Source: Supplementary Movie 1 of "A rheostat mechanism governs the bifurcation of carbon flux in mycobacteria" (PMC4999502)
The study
The authors ask how bacteria divide carbon between the oxidative TCA cycle and the glyoxylate shunt, comparing mycobacteria with E. coli. In E. coli the enzyme AceK adds phosphate to isocitrate dehydrogenase (inactivating it) and removes it (reactivating it).

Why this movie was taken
It is part of the E. coli comparison. The cells are E. coli lacking aceK (ΔaceK), with no wild type in view. They express a fluorescent protein, shown in green (GFP in the caption, YFP in the methods, imaged with a GFP filter set). Phase contrast is merged in, apparently in red. One panel: cells lie under a membrane on a coverslip patterned with a ring (65 µm diameter) around a central post (10 µm), at 37 °C in flowing M9 minimal medium. Carbon source: glucose 0-3 h, acetate 3-18 h, glucose 18-24 h, acetate 24-36 h, glucose from 36 h; label top left, clock top right. Images every 5 min, about 43 h; some file frames may be repeats. Scale bar 3 µm.

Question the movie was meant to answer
How do cells without AceK behave on each carbon source, and what, if anything, changes at each switch?

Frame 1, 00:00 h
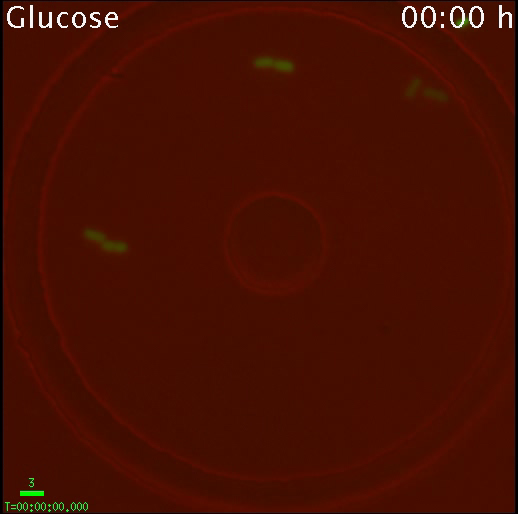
Each E. coli rod here must split isocitrate between two enzymes. Isocitrate dehydrogenase (ICD) sends it around the TCA cycle, yielding NADPH and energy but losing carbon as CO2. Isocitrate lyase sends it into the glyoxylate shunt, which skips both CO2-releasing steps and saves carbon for biosynthesis. On glucose the shunt is largely dispensable, because glycolysis supplies PEP, which PEP carboxylase converts to oxaloacetate. On acetate, carbon enters as acetyl-CoA and net growth depends on the shunt. ICD binds isocitrate far more tightly than the lyase does, so wild-type E. coli uses AceK to phosphorylate and partly inactivate ICD on acetate, then reactivates it when glucose returns. These ΔaceK cells can do neither, so their ICD should stay unphosphorylated and active. The carbon switches test whether they can still grow on acetate, and whether they recover on glucose without needing the phosphatase.

The cells are now on glucose as a sparse founding population: three pairs inside the ring and some signal at its outer edge. Two pairs lie end to end, as sisters do after or late in division, suggesting recent growth, though one frame cannot show its rate. The fluorescent protein fills whole rods and differs in brightness between pairs, probably reflecting expression level; it marks the cells and does not report ICD activity.

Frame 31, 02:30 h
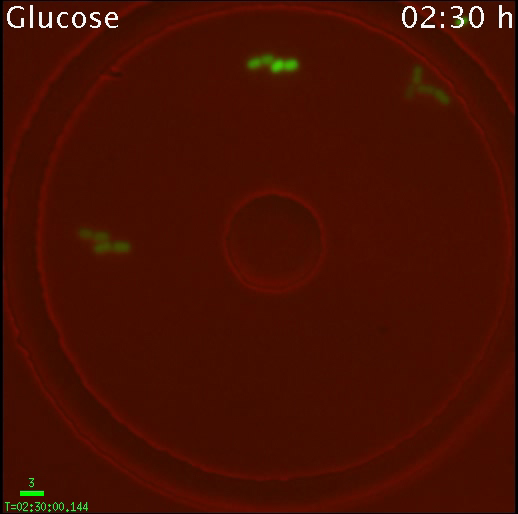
The ΔaceK cells are growing and dividing on glucose, as expected if ICD needs no AceK while glycolysis supplies PEP for anaplerosis. Each founding pair has become a group of about four short rods: the original cells lengthened a little, constricted at midcell and split roughly in half, though some septa may still be closing. Cell number has about doubled, but summed rod length has risen by only roughly 40%, so much of this is division of cells already well into their cycle. That implies a doubling time longer than the 2.5 h elapsed, whereas E. coli in glucose minimal medium at 37 °C usually takes about an hour. The cells are probably still adapting after loading; without wild type, the slowness cannot be pinned on losing AceK.

Late in the interval one group brightens strongly, another modestly, and the third hardly at all. Uneven lighting is therefore unlikely; reporter synthesis outpacing dilution by slow growth is plausible, though local focus could contribute.

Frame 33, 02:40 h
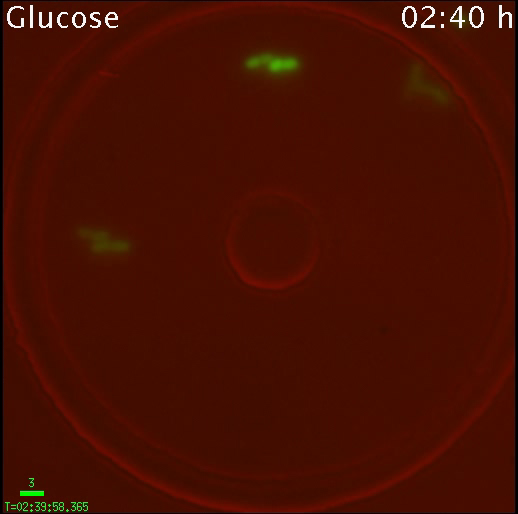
The ΔaceK cells show no resolvable growth or division over these ten minutes on glucose. Each group keeps its four or so rods in the same arrangement. That fits the slow growth so far: at a doubling time above 2.5 h, the rods would lengthen by less than about 5%, too little to detect here. A pause in growth would look the same, so this interval cannot tell the two apart.

The cells' peak fluorescence falls and their outlines blur only in the last five minutes, as the ring and post edges also change, so this is a focus shift rather than reporter loss or leaking cells. The dimming is uneven, with the group beside the outer wall blurring most. The light summed over each group does not fall, however; it keeps rising by roughly 15-25% in the ten minutes, because defocus spreads light without removing it. With almost no enlargement, that supports reporter synthesis outpacing dilution by growth. The constrictions merge into the blur, so whether the septa have closed remains open as the acetate switch approaches.

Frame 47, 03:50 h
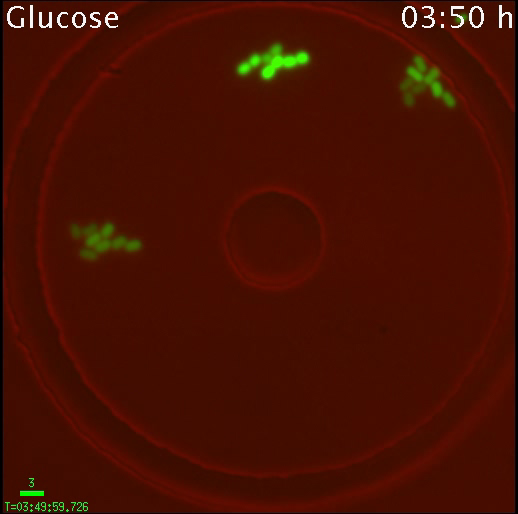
The ΔaceK cells have left their slow start and now grow and divide steadily on glucose. Each group goes from about four rods to about eight in 70 minutes, and total cell area rises about 1.6- to 2-fold, so biomass is now increasing along with division. That approaches the usual rate in glucose minimal medium, so the earlier estimate of over 2.5 h probably captured a lag after loading, not a cost of losing AceK. Branching begins at about 02:55 in the two dimmer groups, as daughters bend out of line and slide alongside their sisters, and becomes obvious everywhere after about 03:15.

The schedule puts acetate at 3 h, but the label still reads glucose at 03:50; uninterrupted growth fits glucose still being present, so this is not yet evidence about acetate.

Cells in all three groups keep brightening after focus recovers at about 02:45. Summed light rises nearly fourfold in the group beside the outer wall and about 2.5-fold in the group farthest from it, faster than the cells enlarge, so reporter synthesis still outpaces dilution. The brightest group saturates the display and cannot be compared.

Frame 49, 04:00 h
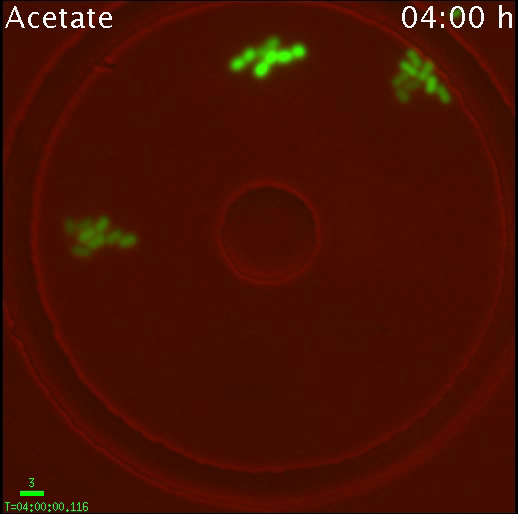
The ΔaceK cells are only now meeting acetate: the label changes between 03:55 and 04:00, about an hour after the stated schedule, so the earlier growth was indeed on glucose. The cells show no visible response yet. All three groups keep their eight or so rods and branched arrangement while the cells and ring shift together, and each group spreads by only a few percent. That allows some last growth on glucose, but it is too close to the measurement limit to give a rate.

An immediate response is not expected. As glucose washes out, glycolytic PEP should fall, and the cells must make biosynthetic precursors from acetyl-CoA. In wild-type E. coli, this requires more acetyl-CoA synthetase, glyoxylate-shunt and gluconeogenic enzymes, so a lag is normal. Here, active ICD should also compete with isocitrate lyase for isocitrate. A pause alone will therefore not implicate AceK; failure to resume growth would be more telling.

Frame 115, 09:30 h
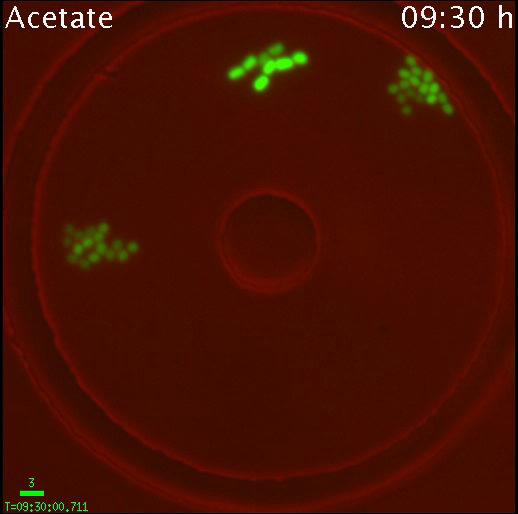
The ΔaceK cells use up their last growth within about half an hour of meeting acetate, and most finish dividing as they do so. Each group gains only some 10% in area before its outline levels off at about 04:25-04:55, and total reporter stops rising at the same time, as expected if protein synthesis has stalled. The group farthest from the wall reaches about 14 short, nearly round cells by 04:30 and then stops dividing. The wall group has about 11 cells by 04:10, and its last few splits trail on until about 07:15-07:40, after growth has ended. The brightest group enlarges slightly but stays at about eight longer cells, so its cells were perhaps less far along. This is reductive division: cycles already under way finish without new mass, as reported for part of the wild-type population after a glucose-to-acetate shift (PMC4299493).

The arrest fits active ICD taking isocitrate from the lyase: acetate could still be oxidised, but too little carbon would remain for net biosynthesis. Yet most wild-type cells also stop growing after this switch (PMC4299493), so AceK loss is not proven as the cause. The cells keep their fluorescence, arguing against widespread lysis, though not proving viability.

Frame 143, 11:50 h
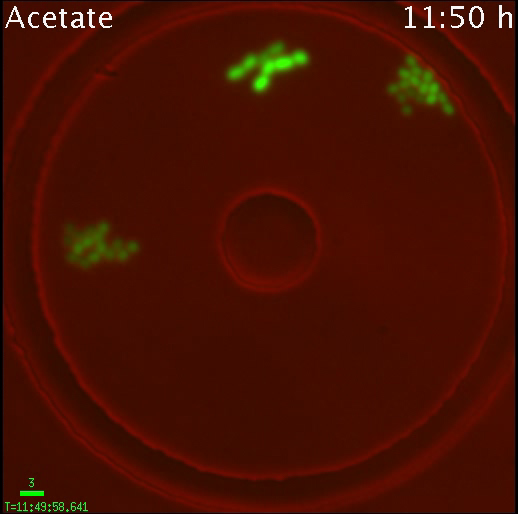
The ΔaceK cells remain arrested, nearly eight hours into acetate, and division has now stopped as well as growth. All three groups keep the same cells in the same places: the two dimmer ones hold about 15 short cells each, and the brightest keeps its eight or so longer ones. The reductive divisions have therefore run out, as expected if only cycles already under way could finish. A 10% enlargement should have shown, so any doubling time exceeds roughly 17 h, whereas adapted wild-type E. coli usually doubles on acetate within a few hours.

Persistent arrest strengthens the case that active ICD is starving the glyoxylate shunt of isocitrate, but an unusually long lag, or a dormant state like that of some wild-type cells after this switch, is not excluded. The cells stay fluorescent and in place, with no sign of lysis; their late softening and slight dimming is a focus change. Whether they are viable awaits the return of glucose.

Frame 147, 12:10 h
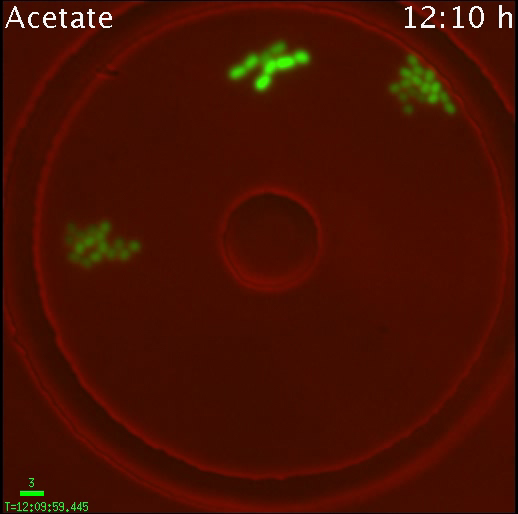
The ΔaceK cells stay arrested on acetate, just over eight hours after the switch, with no visible growth, division or loss. The two dimmer groups keep about 15 short cells each and the brightest its eight or so longer ones, all in the same arrangement. Twenty minutes is too short to tighten the growth limit: even cells doubling every few hours would enlarge by only several percent.

All groups blur and dim at 12:00, most strongly beside the outer wall, but the same cells return sharp by 12:05. This is a focus excursion, and the recovery supports reading the earlier softening the same way. The cells therefore still hold their reporter, so their envelopes are probably intact, but that does not show they are metabolically active. The stasis remains compatible with active ICD depriving the lyase of isocitrate, yet adds nothing to separate that from a long lag or dormancy.

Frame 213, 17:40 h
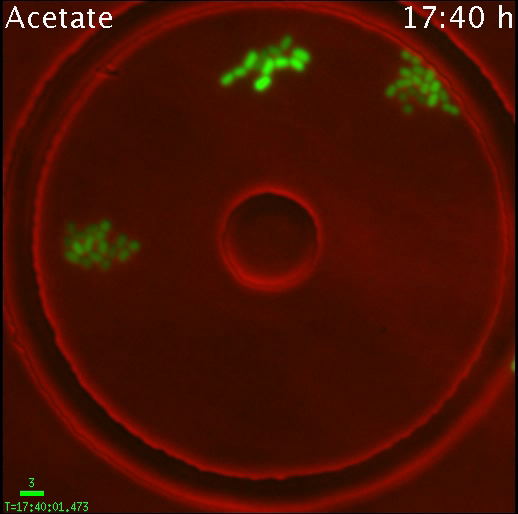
The ΔaceK cells are ending their arrest and growing again while still on acetate, about 10 to 11 h after the switch. Little changes until about 14:00. The rods of the brightest group then begin to lengthen; by 17:40 three of them have divided, one bright daughter sliding alongside its neighbour, so about eight cells become roughly eleven. The two dimmer groups recover as well: many of their round cells stretch back into short rods and push neighbours outward. All three groups gain roughly 10-25% in area after 15:00, and total reporter climbs too, so protein synthesis has resumed.

Recovery is not uniform. At least two nearly round cells, one jutting from the wall group and one at the post-facing tip of the group farthest from it, remain unchanged while their neighbours lengthen. In wild-type E. coli, this switch also splits a population into growing and non-growing cells (PMC4299493).

This corrects my earlier leaning toward a lasting block: much of the arrest was a long lag, and AceK is not strictly required for growth on acetate here. Isocitrate lyase may have accumulated, or isocitrate risen, until the shunt drew enough flux despite active ICD; neither is visible. Near-simultaneous recovery in three separate groups argues for adaptation over rare suppressor mutants. Without wild type, how much AceK loss lengthened the lag remains unknown.

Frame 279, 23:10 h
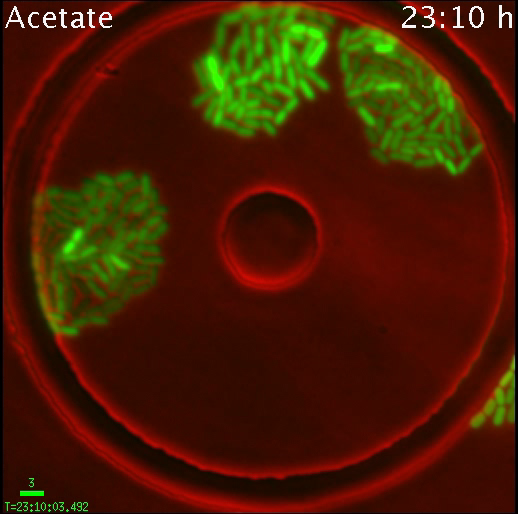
The ΔaceK cells recover rapidly on glucose after continuing to grow slowly on acetate. Between 17:40 and 19:30, still on acetate, each group gains roughly 25-40% in cell area, a doubling time of about 4-6 h, supporting adaptation. Glucose appears at 19:35-19:40. Expansion quickens within the next half hour or so and accelerates until all three groups cover several times their 17:40 area. The doubling time falls to roughly 1-1.3 h in the last interval, about normal for glucose minimal medium.

The short, nearly round cells become proper rods, so mass growth now outpaces division. Even the round cells that sat unchanged through the acetate recovery, one at the wall group's edge and one at the tip of the separate group, begin to elongate from about 20:45, so they were dormant rather than dead. Because ICD was never phosphorylated, recovery should need no phosphatase, and glycolytic PEP again feeds anaplerosis.

A few rods become far brighter than their neighbours. One in the separate group and one at the wall group's edge stay single for over two hours while the cells around them multiply, so slow division lets reporter build up in them.

Acetate has returned by 23:10, after only about 3.5 h of glucose and too recently to show a response.

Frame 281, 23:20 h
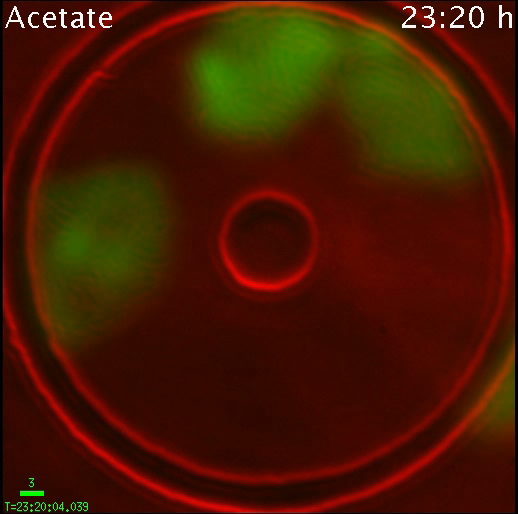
The ΔaceK cells show no response that can be assigned to the return of acetate. At 23:15 the same rods sit in the same arrangement, with group edges perhaps slightly farther out. Cells still doubling about hourly would gain roughly 6% in area in five minutes, so this may be residual glucose growth, but blur has begun and could mimic it. By 23:20 single cells cannot be resolved; because ring and post edges change too and each group keeps its place and relative brightness, this is focus loss, not lysis or reporter leakage.

Biologically, this second switch asks whether the lag repeats. The cells left acetate only about three to four hours ago, so some isocitrate lyase and other acetate enzymes may remain, though diluted by growth and probably repressed by glucose. If enough persists to compete with active ICD, the coming lag should be shorter than the first.

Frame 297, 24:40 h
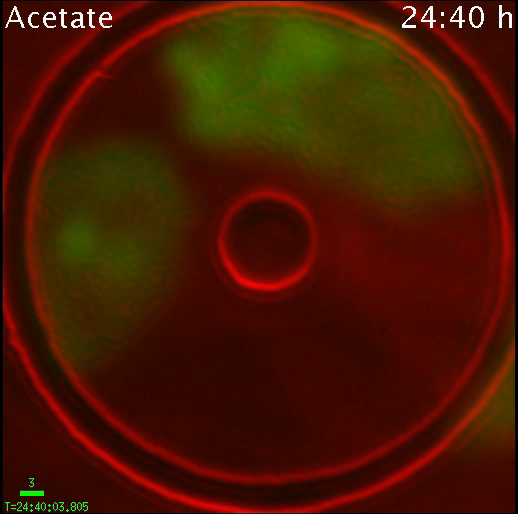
The ΔaceK cells make their last growth on carried-over resources, then stop enlarging again, about 50 minutes after the acetate label returned. Until about 24:00 all three groups spread and the two neighbouring ones close the gap between them; the separate group gains perhaps 40% in area, near the glucose rate. Focus was no worse at 24:00 than at 23:20, so this is growth, not blur. The outlines then hold for 40 minutes, when hourly doubling would have added about 60%.

The first switch gave a similar delay, probably reflecting residual glucose or internal pools. The abrupt stop suggests that any acetate enzymes left from the earlier adaptation are too scarce, against always-active ICD, to sustain growth at once. It says nothing yet about the length of this lag, and wild-type cells can pause too. The dimming of the brightest group may combine dilution by growth with defocus. Blur hides individual cells, so whether division continues is unknown.

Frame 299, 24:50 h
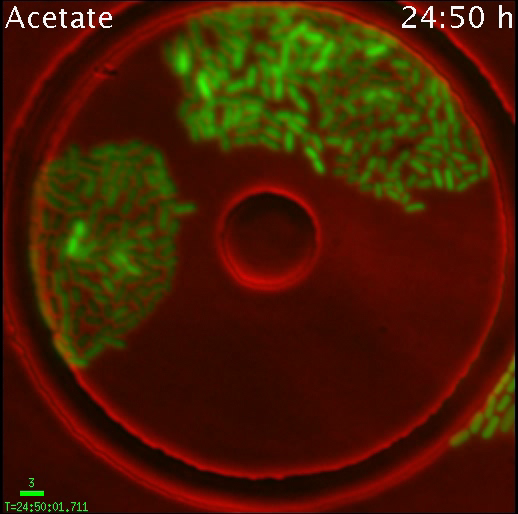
The ΔaceK cells came through the first hour and a half or so of this acetate exposure intact, and they still show no growth. When focus returns at 24:45, each group is a full sheet of separate fluorescent rods, and the same rods hold the same places at 24:50. Five minutes is too short to prove arrest, since even hourly doubling would add only about 6%. However, the sharp outlines reach no farther than the blurred ones did, which fits the stop inferred earlier.

Many rods are short, about 2 µm, especially in the group along the outer wall next to the brightest group. Division has probably again outrun mass growth, as after the first switch, but the blur hid any divisions.

The brightest cells still stand out, so their earlier dimming was mainly defocus rather than dilution. Retained reporter argues against widespread lysis. With ICD presumably still competing for isocitrate, the open question is how long this second lag lasts.

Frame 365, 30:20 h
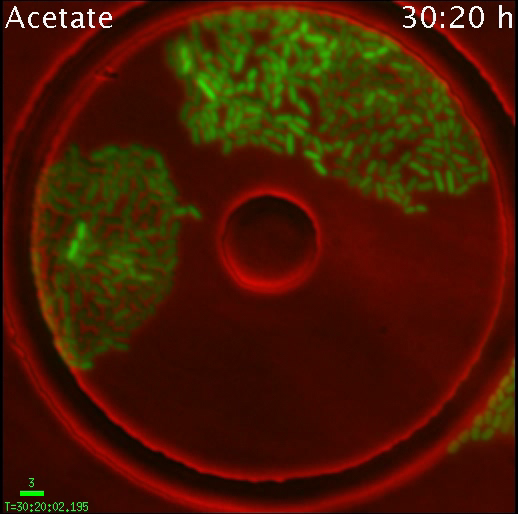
The ΔaceK cells stay arrested as a population through seven hours of this second acetate exposure, while divisions trickle on. Rods split both at the group edges and inside the groups, some as late as about 28:00-29:30: the rod jutting toward the central post is two short daughters kinked at their junction by about 27:35, and single rods deep in the brightest group separate into pairs. Typical cell length falls by about a tenth between 24:55 and 30:20, so this is again mainly reductive division without net growth. All group outlines hold to within about 2%. A 10% gain in area should have shown, so any average doubling time exceeds roughly 40 h.

A few cells are exceptions. One of the brightest rods in the separate group lengthens slowly, divides at about 28:15 and ends roughly half as long again in total, and the outer daughter of the jutting pair also lengthens late on. Adaptation may therefore begin in single cells.

The earlier adaptation has not allowed prompt regrowth. Acetate enzymes were probably diluted or repressed on glucose, leaving too little isocitrate lyase to compete with active ICD. The first lag lasted 10 to 11 h, so this one could still prove shorter, and wild-type cells can pause too. Retained fluorescence argues against widespread lysis; the slow dimming of about 15% is probably bleaching.

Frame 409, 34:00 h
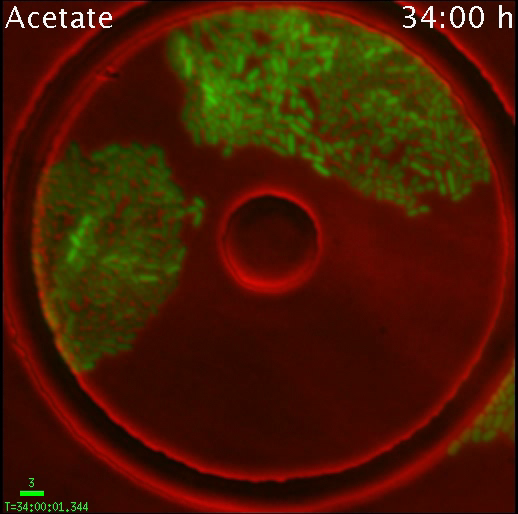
The ΔaceK cells are leaving their second acetate arrest and slowly growing again, without any return of glucose. Recovery begins at about 31:00-31:30, roughly 8 h after the acetate label returned, and involves all the groups: total reporter, which had drifted down for hours, turns upward in each of them, and cells increasingly fill the gaps inside them. Because the new mass fits into those gaps, the outer outlines barely move, so outline alone misses the growth. The clearest single case is the short chain jutting from the separate group toward the central post: its outer rod lengthens, swings sideways and divides at about 33:00, and by 34:00 it forms a branched cluster. The brightest cells in that group lengthen and divide into a longer chain. Softer focus exaggerates the gap filling, but not the rise in reporter.

Repeating the recovery supports adaptation, with isocitrate lyase or isocitrate probably building up until the shunt draws enough carbon despite active ICD. This lag is somewhat shorter than the first 10-11 h, which could reflect leftover acetate enzymes, but crowding differs too and one comparison is weak. How far AceK loss lengthens the lag remains unresolved.

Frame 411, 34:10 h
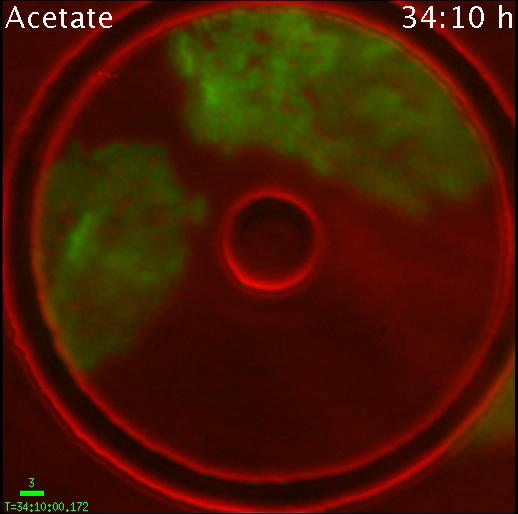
The ΔaceK cells show no resolvable growth or division over these ten minutes on acetate, which neither supports nor weakens the slow recovery described before. At 34:05 the same rods hold the same places, including the small branched cluster jutting toward the central post and the rods bordering the remaining gaps between the two merged groups. Cells doubling every several hours would gain only a few percent in this time, so slow growth and a pause would look alike.

By 34:10 single cells blur and dim, most in the group farthest along the outer wall. The ring and post edges change as well, while each group keeps its outline and its brighter patches, so this is focus loss rather than lysis or leaking reporter. Whether the glyoxylate shunt is now drawing enough isocitrate past active ICD for sustained growth must be judged over hours, ideally before glucose returns and masks it.

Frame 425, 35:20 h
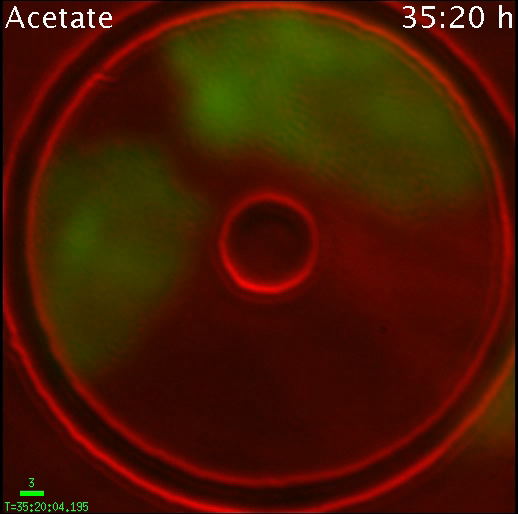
The ΔaceK cells show no measurable spread over these 70 minutes, now about 12 h into the second acetate exposure. Focus stays soft throughout, but between 34:20 and 35:10, when the blur is similar, each group holds the same outline against the wall and toward the post. Doubling at the glucose rate would have enlarged them by nearly 80% in that time, so growth, if any, remains limited. Cells doubling every six hours or so would add only about 10%, close to what this blur can hide, and they could also fill internal gaps without moving the edge. The slow recovery seen before 34:00 is therefore neither confirmed nor contradicted.

The groups keep their relative brightness, which argues against widespread lysis. With ICD presumably still active, any carbon left for the shunt probably supports slow growth at best. The return of glucose, which relieves that dependence, will test how many cells remain able to grow.

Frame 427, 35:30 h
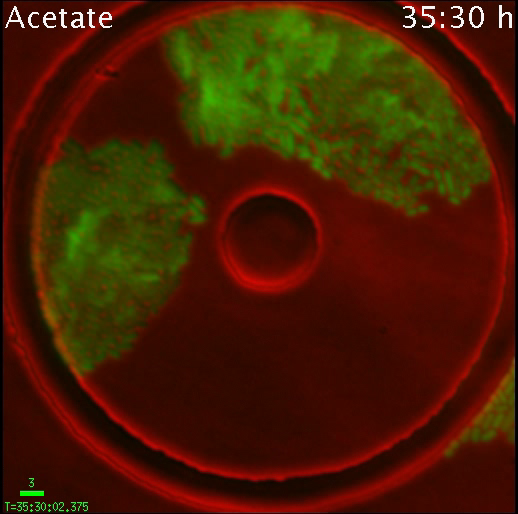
The ΔaceK cells have come through about 12 h of this second acetate exposure as intact, separate rods, and they have been growing out of view. Focus returns at 35:25, and the same cells keep their places at 35:30 as it softens slightly, so nothing resolvable happens within these ten minutes. Against the last sharp view, at 34:05, however, the groups are fuller: most gaps in the separate group are now packed with small cells, the gaps in the two merged groups have shrunk though some remain, and the branched cluster near the post has longer, more splayed rods. Total reporter has risen in every group too. The outlines have scarcely advanced, so the new mass went mainly into internal space.

Many cells are very short, clearly shorter than when this acetate exposure began, as expected when division keeps pace with or outruns slow mass growth. This fits a real but slow recovery, with active ICD probably leaving the glyoxylate shunt only a modest share of isocitrate. Retained reporter and sharp outlines argue against widespread lysis or leakage. The returning glucose will show how many of these cells can resume faster growth.

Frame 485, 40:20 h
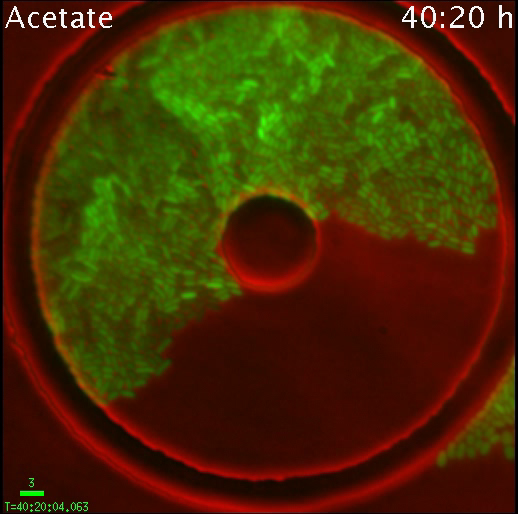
The ΔaceK cells now grow across all groups while still on acetate. The outlines, which had hardly moved while cells packed the internal gaps, advance clearly from about 36:15-36:45: the separate group reaches the post by 37:55, the merged groups reach it by 38:45, and the space between them closes by 40:20. Total area rises about 1.5- to 1.6-fold in under five hours, so doubling averages about 7-8 h. At the glucose rate, area would have risen over 20-fold, so this supports the acetate label over the scheduled return to glucose at 36 h.

Growth is not confined to the edges: bright cells inside the separate group spread, and its bright chain shifts toward the post as a row of separate rods, presumably pushed by dividing neighbours.

The spread continues the recovery that began at about 31:00-31:30, rather than starting a new one; it shows at the edges only now because the gaps are full. Such broad recovery favours slow adaptation over rare mutants, with the glyoxylate shunt probably now getting enough isocitrate despite active ICD.

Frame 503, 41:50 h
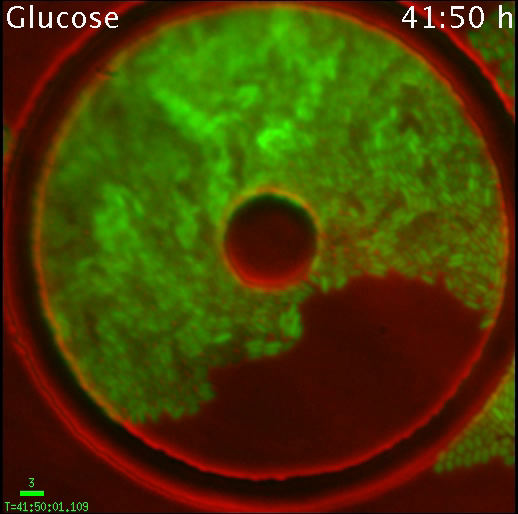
The ΔaceK cells speed up within about an hour of glucose returning, with no long lag. The label changes at about 40:45, and the fronts advance only slowly until about 41:05. They then push steadily into the open sector, and by 41:50 the two fronts meet behind the post. Growth inside the sheet drives this, because bright clusters well behind the front also drift toward the open space. Cells along the advancing edge are clearly rod-shaped, and another population appears outside the ring.

Occupied area rises by about a quarter over the interval, mostly after 41:05. The doubling time falls from about 7 h on acetate to about 3 h, so growth has at least doubled in rate, although the roughly hourly doubling of the first return to glucose is not reached. Crowding or stacking may hide new mass, and blur prevents counting divisions.

Unlike the acetate switches, this one probably needs little retooling: glycolytic PEP again feeds anaplerosis, and unphosphorylated ICD needs no phosphatase. These cells were already growing, however, so this is a gentler test than rescue from full arrest.

